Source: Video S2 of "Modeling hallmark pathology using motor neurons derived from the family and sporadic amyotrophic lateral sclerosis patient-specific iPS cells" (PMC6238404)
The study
The authors make induced pluripotent stem cells from ALS patients (one with a TDP-43 G298S mutation, two sporadic), differentiate them into spinal motor neurons in culture, and examine TDP-43, neurofilaments and mitochondria.

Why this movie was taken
It lets neurofilament, including inclusions (focal accumulations), be watched in living neurites. ALS iPSCs carry a doxycycline-inducible neurofilament light chain-EGFP fusion (NFL-EGFP) at the AAVS1 locus, switched on 24 h before imaging; which patient line is not stated. This file is the green channel only (NFL-EGFP). Mitochondria were also labelled with MitoTracker Orange, but that channel is in a companion video. Single panel, 40x objective, 3 s exposure. The printed clock runs from 1 s to 18 min 39 s over 101 rounds, about 11 s per round (the methods say every 5 s for 10 min); the file has 51 frames, so it may skip rounds. Scale bar 10 µm.

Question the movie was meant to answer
How is fluorescent neurofilament distributed in living motor neurons, and does its position or appearance change over time?

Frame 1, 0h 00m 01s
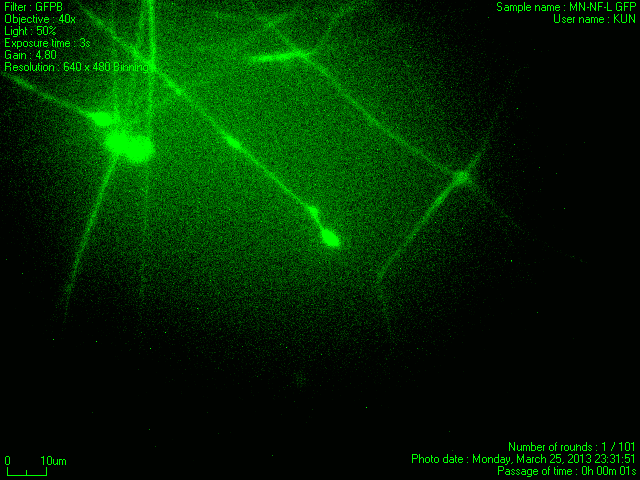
Motor neurons build the inside of their long axons from neurofilaments, polymers in which the light chain (NFL) co-assembles with medium and heavy chains to set axon calibre. Subunits are made in the cell body and, as known from other neurons, filaments travel by slow transport: brief motor-driven runs along microtubules separated by long pauses. Supply, transport and turnover normally keep the array fairly even, and focal pile-ups of neurofilament are a hallmark of ALS motor neurons. Here, patient-derived neurons have expressed NFL-EGFP for about a day, and the movie asks whether its distribution shifts over some 19 minutes.

At the start, NFL-EGFP already extends far into the thin neurites, but unevenly. The long central neurite carries faint signal along its shaft, with a spindle-shaped accumulation midway, a smaller one further along, and an intense bulb about 5 to 7 µm long where its visible signal stops. The neurite itself does not stop there: in the phase-contrast companion of this field the bulb is a swelling just past a crossing neurite, and a thin process continues roughly 15 µm to the next junction. It is therefore a swelling or inclusion in passing, or the tip of one axon lying along another, rather than a free growth cone. The two saturated lobes near the shaft, about 12 µm across together, are rounded, phase-bright bodies, probably cell bodies. The distant node where several processes meet is another. One frame cannot separate stable deposits from filaments in transit, and the induced expression may itself contribute to accumulation.

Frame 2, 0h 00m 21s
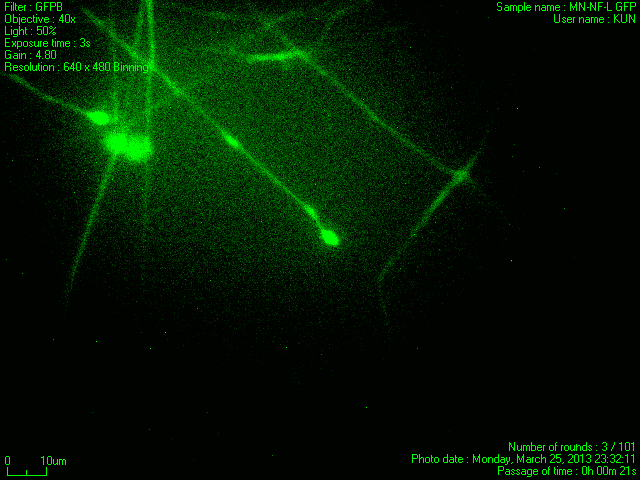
The neurons keep almost the same neurofilament layout over these 20 seconds. The accumulations in the central neurite persist as separate deposits, with no visible splitting, merging or emptying into the shaft. This suits material held in place, though filaments known to pause for long periods could look the same over so short a time.

The spindle sits only about 0.3 µm farther from the bulb, close to what can be measured, while the smaller accumulation shifts by about 0.5 µm, partly sideways, so the bend just before the bulb is gentler. The bulb itself hardly moves. The neurite has probably flexed or straightened slightly; transport of the spindle cannot be excluded. The deposit beside the large lobes moves about 1 µm, mostly its own motion, because static debris in the phase companion shows a drift of only about 0.2 µm.

NFL-EGFP dims in most neurites together with the background haze, which falls by roughly 40%. Phase images of the field stay equally sharp, so bleaching is likelier than a focus change or neurofilament loss.

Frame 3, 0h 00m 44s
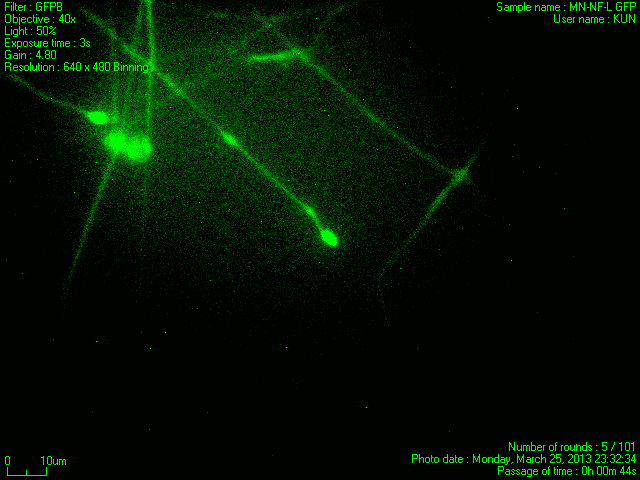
The neurons hold their neurofilament pattern for a further 23 seconds: the spindle, the smaller accumulation and the bulb all remain distinct, with no NFL-EGFP visibly passing between them. The spindle creeps about 0.6 µm farther from the bulb, whereas the deposit beside the lobes moves only about 0.3 µm, half of it drift, so the spindle's step belongs mainly to its own neurite, through slight flexing, local pull or slow sliding. In cultured mouse cortical neurons, single neurofilaments run at about 0.3 µm per second in bouts of a few micrometres (PMC3000839), so a moving filament could have gone well beyond this. The deposits therefore behave as bulk material that is mostly parked, although brief runs by individual filaments could go unseen within the labelled shaft, or between frames.

NFL-EGFP fades further in the thin neurites along with the haze, again suggesting bleaching. The lobes, now less saturated, show two rounded outlines, matching the pair of phase-bright bodies in the companion view, probably two adjacent cell bodies.

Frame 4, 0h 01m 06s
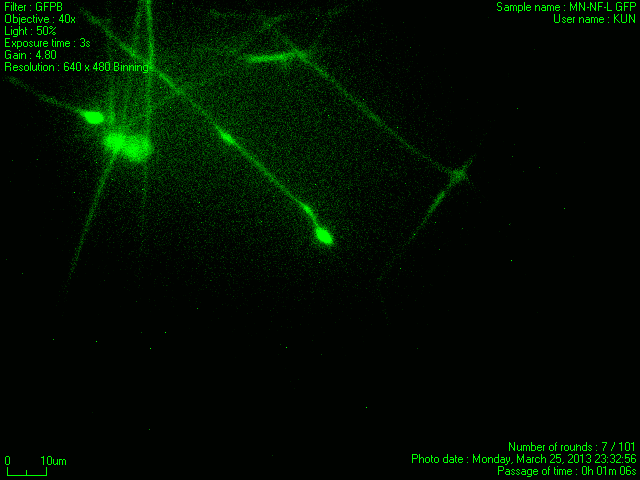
The central neurite now shifts as a unit and carries its neurofilament deposits with it, rather than passing filaments between them. The spindle and the smaller accumulation both move about 1 µm back along the shaft, keeping their spacing. The bulb, which earlier hardly moved, follows by a slightly greater distance, bringing it closer to the neurite that crosses just behind it. Motors moving deposits independently would probably change their spacing. This shared shift instead suggests tension pulling the neurite's contents back, with the neurofilament mass embedded in them.

The deposit beside the lobes also moves about 1 µm, while the lobes and the distant node shift by less than about half that. Field drift, read from static debris in the phase companion, is only about 0.1 µm, so these are real movements of particular neurites. The thin process beyond the bulb stays in place, so the bulb slips back without its neurite visibly pulling free.

NFL-EGFP keeps fading in the thinner neurites, with bleaching still the likeliest cause.

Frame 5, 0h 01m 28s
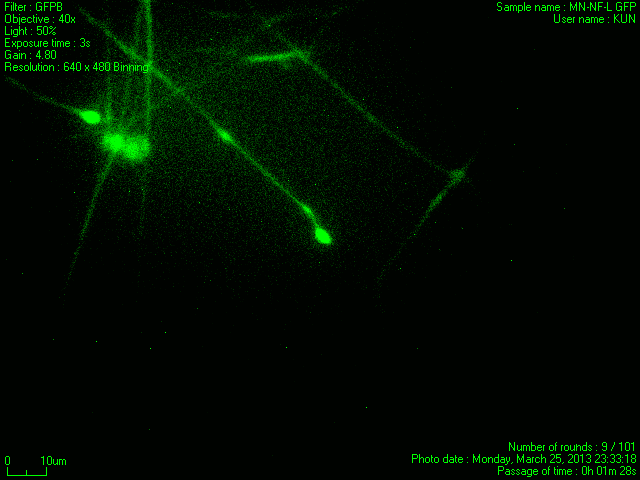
The neurons still keep their neurofilament in the same deposits, but the central neurite continues to be drawn back unevenly over these 22 seconds. The spindle moves about 0.7 µm back along the shaft after drift is allowed for, while the bulb stays almost still and the smaller accumulation shows no clear step back. Field drift is only about 0.15 µm, enough to explain most of the bulb's movement but not the spindle's. The deposit beside the lobes also moves on by about 0.6 µm, whereas the lobes and the distant node shift by only a few tenths.

The spindle's spacing from the bulb therefore grows by about 0.5 µm. This could mean local stretch, with a pull from behind acting against a bulb that is held more firmly, or slow sliding of the spindle's filament mass within the neurite. The step is small, and the smaller accumulation is too faint to place to better than a few tenths of a micrometre. No NFL-EGFP visibly leaves the spindle along the shaft, and the bulb stays put.

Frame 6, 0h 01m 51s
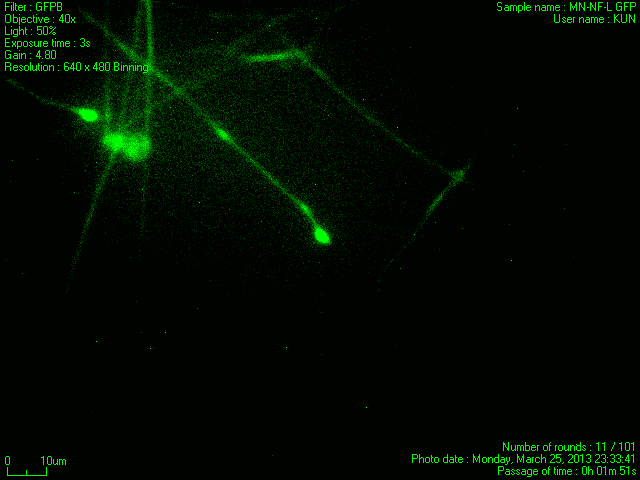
The neurites shift relative to one another over these 23 seconds while their neurofilament deposits stay intact. The deposit beside the lobes moves roughly 0.8 µm and the spindle about 0.6 µm, both away from the bulb, yet the lobes move less and the distant node shifts slightly the opposite way. Uniform drift, about 0.1 µm here, cannot explain this. Slight flexing or uneven tension in loosely attached processes is likelier.

The smaller accumulation moves back along the axon at least as far as the spindle, so their spacing holds. That weakens the case for the spindle being transported independently and suits filament masses carried with the shaft. The bulb lags, moving only about 0.2 µm, so the stretch of shaft between it and the spindle lengthens a little more. A bulb held in place while the shaft is pulled would give this pattern; the neurite crossing just behind it is one possible obstacle. The spindle keeps its form, and no NFL-EGFP visibly enters it from the shaft.

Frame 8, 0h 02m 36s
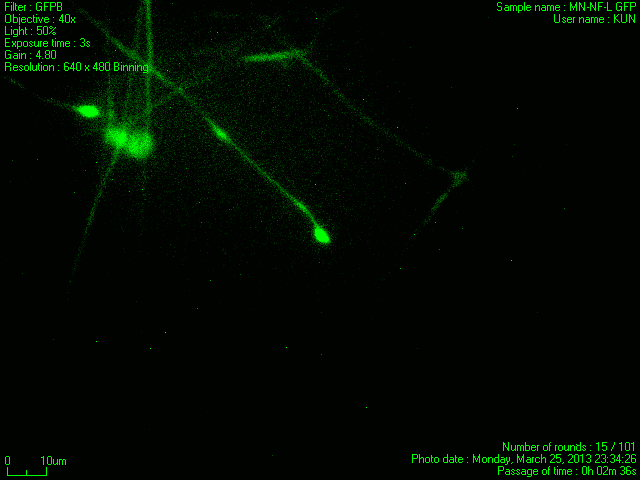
The central axon is drawn back a little more while its bulb stays fixed, so the stretch just before the bulb lengthens. Over 45 seconds the smaller accumulation moves about 0.8 µm back along the axon and the spindle about 0.5 µm, whereas the bulb hardly moves. In the phase companion the bulb sits just beyond the crossing neurite, on the far side from the pull, so that crossing, or an adhesion there, may be holding it.

The smaller accumulation grows fainter, but the shaft beside it fades in proportion, so bleaching explains the change better than loss of its filaments. It now forms a streak along the curved approach to the bulb, as a loosely packed cluster in a neurite under gentle tension might. No NFL-EGFP visibly travels into the bulb or the spindle.

The deposit beside the lobes swings by almost 1 µm and changes its tilt without breaking up, as expected if its process bends and carries it along. The lobes also shift by about 1 µm, so this neighbouring group is moving too.

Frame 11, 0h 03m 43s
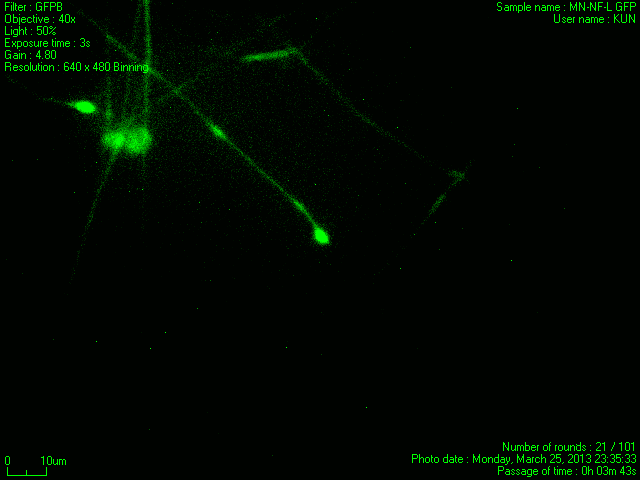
The axon holds its neurofilament in the same deposits while its shaft is pulled back from a nearly fixed bulb. Over these 67 seconds the spindle moves roughly 0.8 µm and the smaller accumulation about 0.4 µm away from the bulb, which shifts by no more than about 0.2 µm, and the bend before the bulb eases. The distance from spindle to bulb has now grown from about 35 to 37.6 µm since the early frames. That pattern suits mild tension stretching and straightening the segment while the bulb is held, probably at or near the neurite crossing beside it. The smaller accumulation remains a short, distinct streak.

The two large lobes beside the axon shift against each other, from a tilted pair to nearly level, mostly within the first 45 seconds. Phase contrast shows two rounded bodies in contact, probably cell bodies, and their rocking suggests they are loosely attached to the substrate. The neighbouring deposit moves a little over 1 µm with its process and stays intact.

No NFL-EGFP visibly passes between deposits, and the bulb does not advance.

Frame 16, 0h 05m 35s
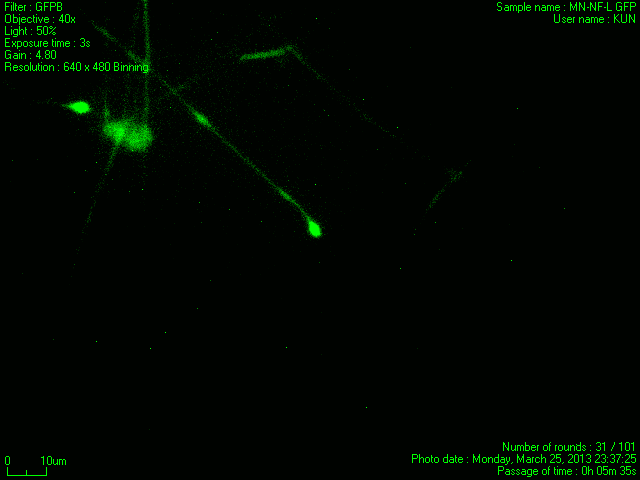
The contents of the central axon are now being drawn back along its own line, carrying the neurofilament deposits with them. Over 112 seconds the spindle travels roughly 5 µm and the smaller accumulation about 4 µm away from the bulb end, keeping their spacing to within about 1 µm. The movement is gradual, starting after the first 20 seconds or so. The bulb follows by only about 2.5 µm, so the segment between spindle and bulb stretches to about 40 µm. Field drift is under 0.5 µm and cannot explain this.

In the companion channels the phase-dark swellings and the mitochondria in the shaft slide back at a similar pace, while the process beyond the bulb and the mitochondria at the next junction stay put. The whole interior is therefore moving, not neurofilament alone. In chick sensory neurons, raised tension likewise draws docked mitochondria back in bulk (PMC5544698). Mechanical tension, perhaps actomyosin contraction or a pull from elsewhere in the network, probably stretches the shaft against the bulb, which now abuts the crossing neurite and may be caught there. The average speed, near 0.05 µm per second, is also far below a typical filament run.

No deposit divides or empties. The lobes tilt again, and bleaching probably explains the continued dimming.

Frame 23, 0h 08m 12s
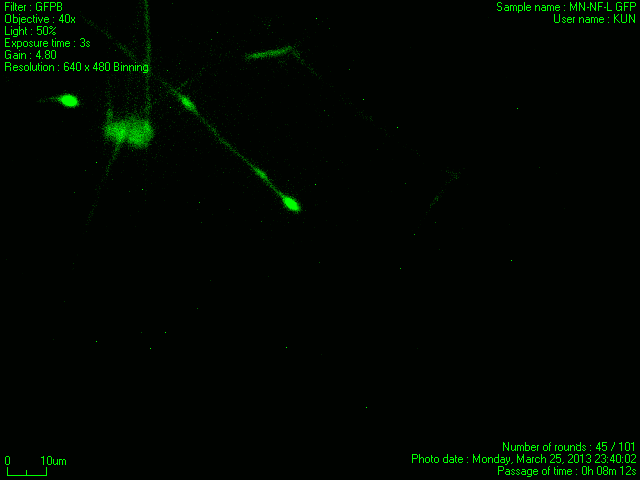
The bulb slips past the neurite that crosses its path and catches up with the shaft, so the NFL-EGFP-labelled stretch shortens. It travels roughly 9 µm back along the axon's line and the smaller accumulation about 8 µm, while the spindle moves only about 5.5 µm and slows toward the end. The spindle-to-bulb distance falls from about 40 to 37 µm, undoing the stretch of the last interval. The phase companion shows the swelling squeezing through the crossing between about 6 min 20 s and 7 min 30 s, then moving fastest, near 0.07 µm per second. This suggests stored tension that recoils once a snag gives way, perhaps with actomyosin contraction behind it.

The axon does not simply shorten from a free end. A thin process still joins the crossing to the next junction, with a small phase-dark thickening left at the crossing that carries no detectable NFL-EGFP. Either the swelling and its filaments slide back inside a continuous neurite, or an axon tip withdraws along a companion or thin strand; without a membrane marker these look alike.

The deposit beside the lobes moves about 3 µm, whereas field drift is under 0.5 µm. All deposits stay intact.

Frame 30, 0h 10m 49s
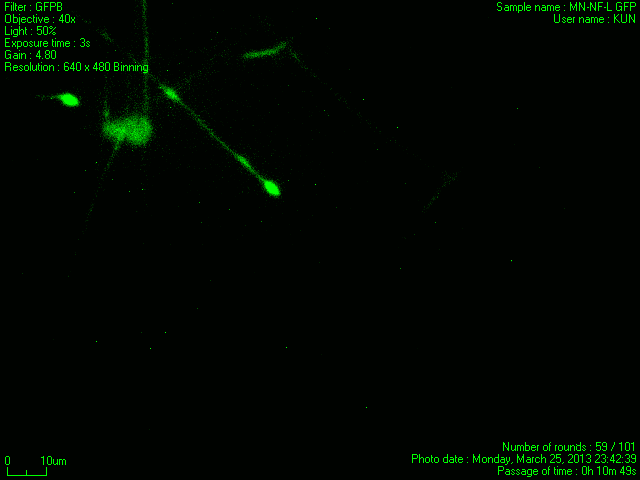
The axon's contents keep sliding back: the bulb comes back about 6.5 µm along the shaft's line, the smaller accumulation about 6 µm and the spindle about 4.5 µm. The spindle, slow at the end of the last interval, speeds up again. The segment between spindle and bulb shortens by about 2 µm, mostly between the spindle and the smaller accumulation and only about 0.5 µm next to the bulb. The segment is now back near its starting length of 35 µm. Recoil of a stretched shaft, with actomyosin contraction or tension from further back, would explain this.

The bulb averages about 0.04 µm per second, slowing to nearly 0.02 soon after 8 min and speeding to about 0.06 near the end, so the resistance or the pull is uneven. Field drift accounts for about 0.7 µm. The deposit beside the lobes, the lobes themselves and the distant node each make only small movements, so this shift belongs mainly to this axon.

The shaft stays continuous, and no NFL-EGFP visibly leaves the deposits. In phase contrast a thin neurite still runs on from the bulb through the crossing to the far junction, so the labelled mass has moved back without the whole neurite disappearing.

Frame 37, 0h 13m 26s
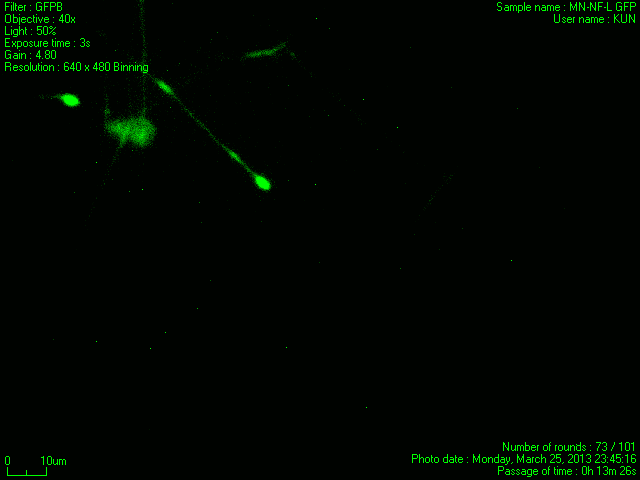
The backward slide of the axon's contents slows and nearly stops, suggesting that the forces on its neurofilament-filled swelling are approaching balance. The bulb comes back only about 2.5 to 3 µm, less than half the previous distance. Roughly 2 µm of that falls in the first 45 seconds, and after about 12 minutes on the clock it barely moves.

The spindle moves back by about 2.5 µm, so it ends at almost the same distance from the bulb, near 35 µm, the length this segment had before it was stretched. That fits elastic tension having been spent; weaker actomyosin contraction or a firmer hold on the substrate could also slow it. The spindle seems to creep on slightly after the bulb has stalled, but the difference is close to measurement error. Neighbouring lobes shift slightly the other way, and field drift is about 0.5 µm, so drift does not account for the movement.

The accumulations stay intact and nearly equally spaced, with no visible exchange of NFL-EGFP. The thin process ahead of the bulb persists in phase contrast. Thin neurites fade further, but bleaching remains likelier than neurofilament loss.

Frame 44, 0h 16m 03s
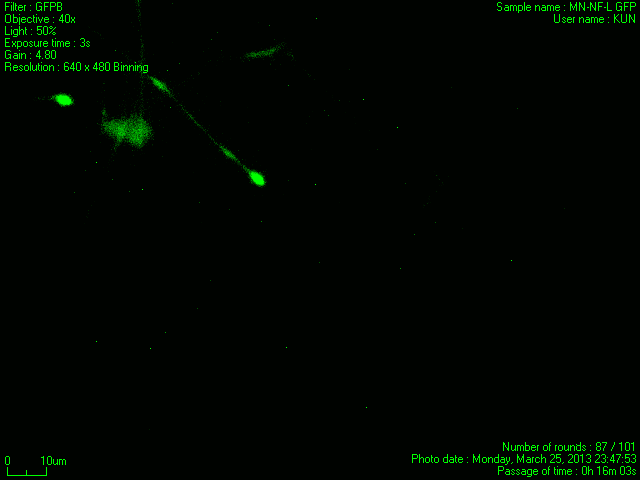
The backward slide has nearly run out. The bulb stays almost put for about 20 seconds, slips back roughly 1 µm by 14 min 11 s, adds a little more by about 15 minutes and then holds. The stall I described last time was therefore a pause, not a final stop. A brief slip followed by a hold could mean that a point of friction or adhesion gave way before tension and grip balanced again, though the step is small.

The spindle creeps back more gradually, by about 1.5 µm, and ends at nearly the same distance from the bulb. The shaft therefore shows no net contraction over this stretch. Static debris in the phase companion drifts about 0.5 µm the same way, so the axon's own movement is only a little over 1 µm, and most of the lobes' shift is drift. The deposit beside the lobes slides about 1.5 µm toward its own faint process, more than drift explains, perhaps in another neurite under tension.

The main accumulations persist without visible exchange. The smaller one looks dimmer, but so do the thin neurites, making bleaching likelier than filament dispersal.

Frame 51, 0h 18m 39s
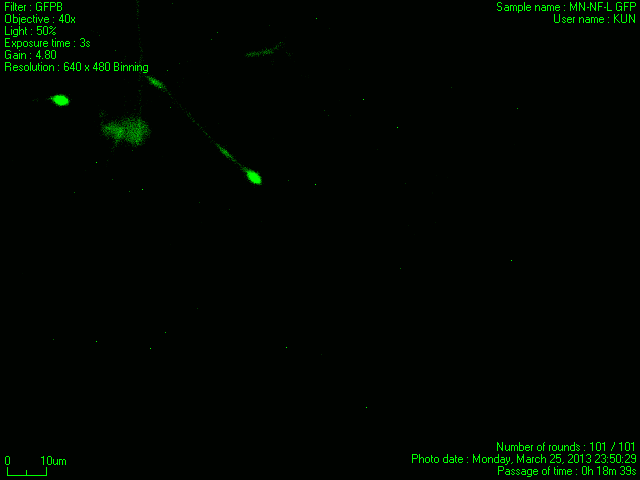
The axon ends the movie close to mechanical balance, with only a slow residual slide. Over these 156 seconds the bulb and the spindle each shift back by nearly 1 µm, and the accumulations stay distinct. Static debris in the phase companion drifts about 0.5 µm in a similar direction, so half of this, and most of the movement of the lobes and their neighbouring deposit, is drift rather than pulling within the axon.

Added over the movie and corrected for nearly 4 µm of drift, the bulb has moved back about 22 µm. The main change in neurofilament position is therefore bulk displacement, shared by the mitochondria in the shaft, with no resolvable transport between deposits. It is not the loss of a whole neurite: phase contrast still shows a thin process running on from the bulb through the crossing to the far junction. A swelling sliding within that neurite, or an axon tip withdrawn along a companion or leaving a thin strand, both remain possible. The bulb's signal is saturated and could hide modest gain or loss. The shaft fades further, with bleaching likelier than filament disassembly. Without control neurons, neither the deposits nor the movement can be attributed to ALS.

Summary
Neurofilaments support axon calibre and, as known from other neurons, travel slowly by brief motor-driven runs between long pauses. In these patient-derived motor neurons, NFL-EGFP marks thin neurites and several focal accumulations. The brightest, a bulb where the label stops, is not a free axon end: the phase-contrast companion shows a swelling next to a crossing neurite, with a thin process continuing beyond it. Over the first 4 minutes the bulb moved little, while the spindle-to-bulb distance stretched from about 35 to 38 µm, and then to about 40 µm by 5 min 35 s. The bulb slipped through the crossing at about 6 min 20 s to 7 min 30 s. Between about 4 and 11 minutes it moved some 17 µm back along the shaft's line, and the segment recoiled to about 35 µm. The slide then slowed, with a pause and small slips, adding about 4 µm by 18 min 39 s.

After correction for nearly 4 µm of drift, spindle and bulb each moved about 22 to 23 µm. Mitochondria in the shaft moved with them, while the process ahead stayed in place, so the axon's contents probably slid back in bulk under tension. Snagging at the crossing, release and actomyosin contraction are plausible causes, but no force or adhesion was measured. Thin neurites faded mainly by bleaching, since phase images stayed equally sharp.

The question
The movie answers this partly. Neurofilament is unevenly distributed: NFL-EGFP is faint along the neurites and concentrated in a spindle, a smaller cluster, a bulb-like swelling, a deposit in a second neurite and rounded bodies that are probably cell bodies (0 min 01 s). Its position clearly changes, mainly by bulk displacement within the central axon, as comparing 3 min 43 s, 10 min 49 s and 18 min 39 s shows. Its form changes little: the main accumulations persist, without visible splitting, merging or exchange.

Single-filament transport is not resolved, and saturation and bleaching prevent judging gain or loss of neurofilament. Whether every accumulation is an inclusion is unknown, and without control neurons nothing here can be attributed to ALS.

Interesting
Neurofilament stops sharply at the bulb although a neurite continues past it, and the bulb moved about 22 µm without that neurite breaking. Either a filament-filled swelling slides inside one neurite, or an NFL-positive axon tip withdraws along an unlabelled companion or leaves a thin strand. Confidence is high for the movement, low for which of these it is. A membrane marker and sparse labelling would separate them.

A second neurite may behave alike. The deposit beside the lobes is also a swelling with a thin process on either side, and it moved about 9 µm after drift correction. The lobes themselves moved about 6 µm, so tension may be rearranging part of the network. MitoTracker in the companion also became less punctate, which could reflect dye redistribution or light stress. Confidence in the cause is low. Lower light doses and blebbistatin would test it.

The smaller accumulation ended about 2 µm closer to the spindle and 2 µm farther from the bulb, although the spindle-to-bulb distance barely changed overall. Local contraction, slow sliding of filaments or straightening of the bend could explain it. Confidence is low to moderate. Photobleached marks on the axon, alongside a microtubule label, would separate these.

The bulb and the deposit stayed bright while the lobes and shafts faded. They may hold denser neurofilament, but saturation could produce the same contrast. Confidence is low. Unsaturated z-stacks, FRAP and staining of endogenous neurofilament would help.

